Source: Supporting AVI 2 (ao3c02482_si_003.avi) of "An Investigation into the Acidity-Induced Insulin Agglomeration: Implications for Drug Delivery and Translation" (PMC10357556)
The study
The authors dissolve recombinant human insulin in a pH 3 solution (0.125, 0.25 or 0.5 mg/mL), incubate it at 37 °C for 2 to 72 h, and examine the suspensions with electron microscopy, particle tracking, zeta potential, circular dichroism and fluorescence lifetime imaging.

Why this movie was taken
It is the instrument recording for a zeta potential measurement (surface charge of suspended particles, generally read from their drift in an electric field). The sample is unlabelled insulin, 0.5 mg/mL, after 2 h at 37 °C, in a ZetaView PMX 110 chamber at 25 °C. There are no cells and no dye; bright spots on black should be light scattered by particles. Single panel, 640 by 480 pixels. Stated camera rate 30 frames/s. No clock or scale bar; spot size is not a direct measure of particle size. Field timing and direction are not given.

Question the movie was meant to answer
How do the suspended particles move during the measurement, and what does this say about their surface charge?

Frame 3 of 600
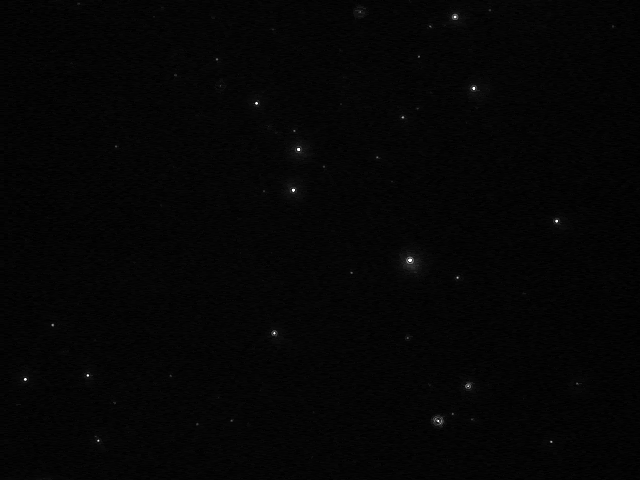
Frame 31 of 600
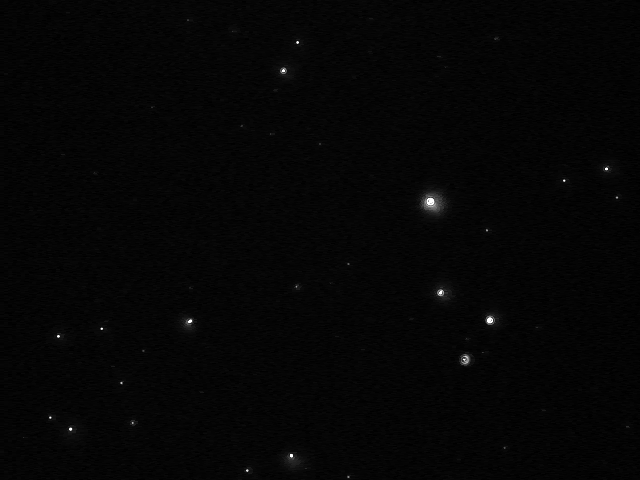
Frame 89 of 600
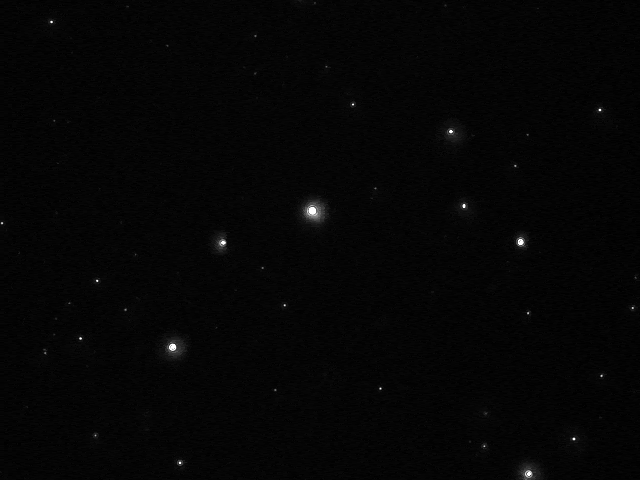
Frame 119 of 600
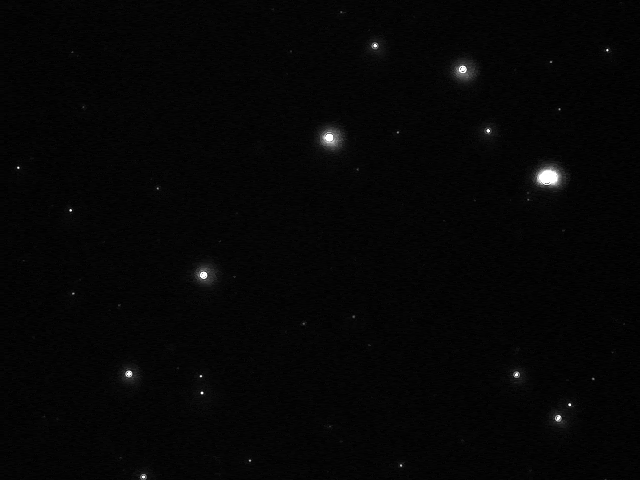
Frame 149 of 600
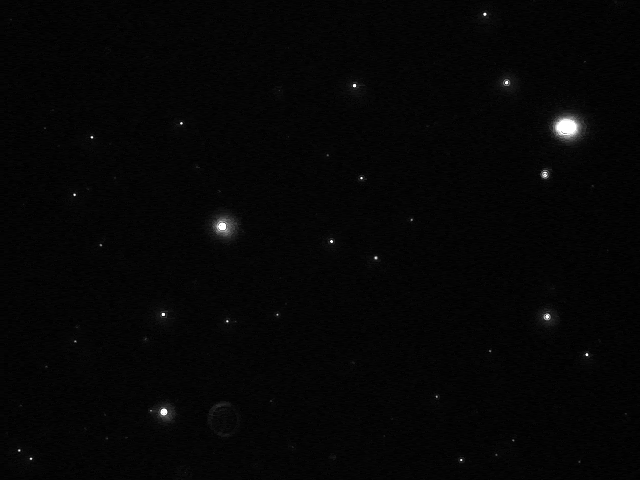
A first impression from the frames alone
Sideways motion is one-directional, with near-zero pauses at both views: an on/off field fits better than a reversing one. Frames: in all twenty 30-frame runs the particles move right in five-frame pulses and nearly stop sideways in between, while the rise continues. After the view changes at frame 301 the rise falls to about half, but pulse and pause stay the same. Inference: a reversing field on a steady rightward drift gives standstill only if drift and field velocity happen to be equal. That match would have to hold at both views although the background flow changed, so a field that switches on and off in one polarity is simpler. Established knowledge: electrophoresis methods commonly alternate polarity to limit electrode polarisation, so a one-way pulse deserves an explanation. A faster alternating motion aliased by the poor sampling (about 289 distinct images in 600) is also possible.

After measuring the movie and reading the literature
One-way pulsed drift reflects the instrument's pulsed field
Insulin particles in this surface-charge recording step to the right for five frames and then stop sideways for five; the paper's data sheet for the same kind of sample says the field was pulsed, but the movie cannot settle whether the field switched off or reversed against a background flow.

The test that would decide this, a voltage log or a reversed-polarity recording, is not available, so the polarity of the field stays untested.

Insulin at pH 3 lies below its isoelectric point, so its agglomerates should be positive and drift in a field. The first reader saw them move right in five-frame pulses and stop sideways in between, and argued for a one-polarity on/off field.

The motion is real. In 20 of 20 runs pulses are faster than pauses; 59 of 60 pulse blocks exceed 0.15 px/frame and 59 of 60 pause blocks stay within it. Of 545 particles, 435 follow the rhythm and 110 do not, as Brownian noise would allow; vertical motion is at chance, 276 of 545. Mean pause speed is -0.023±0.014 in the first view and +0.016±0.013 in the second, while the rise halves. The size movie shows no rhythm. The standstill is not perfect: each pause starts with a small leftward step.

Pulses need no new explanation. The data sheet for this nominal sample prints '3,14 V/cm (pulsed)', five cycles and two stationary layers. Its thumbnail was not found in this movie, so it probably describes another recording of the sample.

Does the field switch off or reverse? The reader noted that reversal needs background drift to equal field speed at both views. Other numbers make that possible. With the sheet's field, reversal gives mobilities of 1.19 and 1.06, near the printed 1.23; on/off gives 2.37 and 2.11. In 14 of 14 of the better-matched gaps between runs, particles moved right, at 0.132 and 0.191 px/frame, like the in-run means. The size movie also drifts right.

Several results count against reversal. Pulses continuing one way through the gaps would give the same gap drift. A field averaged over the duty cycle would rescue on/off. Particles differ significantly in their pulse speeds but not in their pause speeds, and the expected anticorrelation between the two is absent within error. Half of the second view's gap matches are weak.

I put reversal at 55% and on/off at 43%, which is close to undecided. Aliasing is unlikely because the phase is the same in every run.

The finding is a correct description of one recording in a documented instrument mode, plus an inference the evidence cannot confirm. It says nothing new about insulin. Searches found no open description of this instrument's waveform.

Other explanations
1. One-polarity on/off field, 43%. For: pause near zero at both views although the rise halves; the word 'pulsed'; on-on covariance is clearly positive, 0.0104 [0.0048, 0.0163], while off-off is not, 0.0048 [-0.0009, 0.0107]; no coincidence needed. Against: mobility about 1.8 times S6 unless 3.14 V/cm is a duty-cycle average or the software averages over pauses; gap drift then requires pulsing while not recorded.
2. Faster alternation aliased by sampling, 2%. Against: same phase in 20 runs, flat five-frame plateaus, no repeated frames, same result at half sampling.
3. Codec or stage artefact, under 1%. Against: pulses do not follow the keyframe spacing and the control movie has none.

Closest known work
Nearest: PMC10357556 (source, opened): prints the pulsed field and the resulting mobility; leaves out polarity and pulse length. What is left as new is only the measured rhythm, five frames on and five off. PMC7827561 (opened): zeta potential by video tracking on a Malvern instrument with electro-osmosis subtracted; other instrument, no such pulse scheme in the passages read. PMC8539200 (opened) and PMC10244507 (opened): ZetaView measurements, waveform not given in the passages read. PMC11053090 (abstract only): microelectrophoresis of condensates.

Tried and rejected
Gap shifts from all spots were unreliable and were redone with large spots; gap 300>301 was dropped because the view changes there. A hint of negative on-off covariance with short segments (-0.0030 [-0.0069, 0.0009]) was not significant and remained so with longer ones. Brightness slopes were flat in both phases. Thumbnail matching found neither S6 in this movie nor S4 in the size movie (6 of 8, null 6 of 8); a first attempt with fewer spots was also negative and one larger attempt returned nothing. Nine searches found no open description of the waveform.

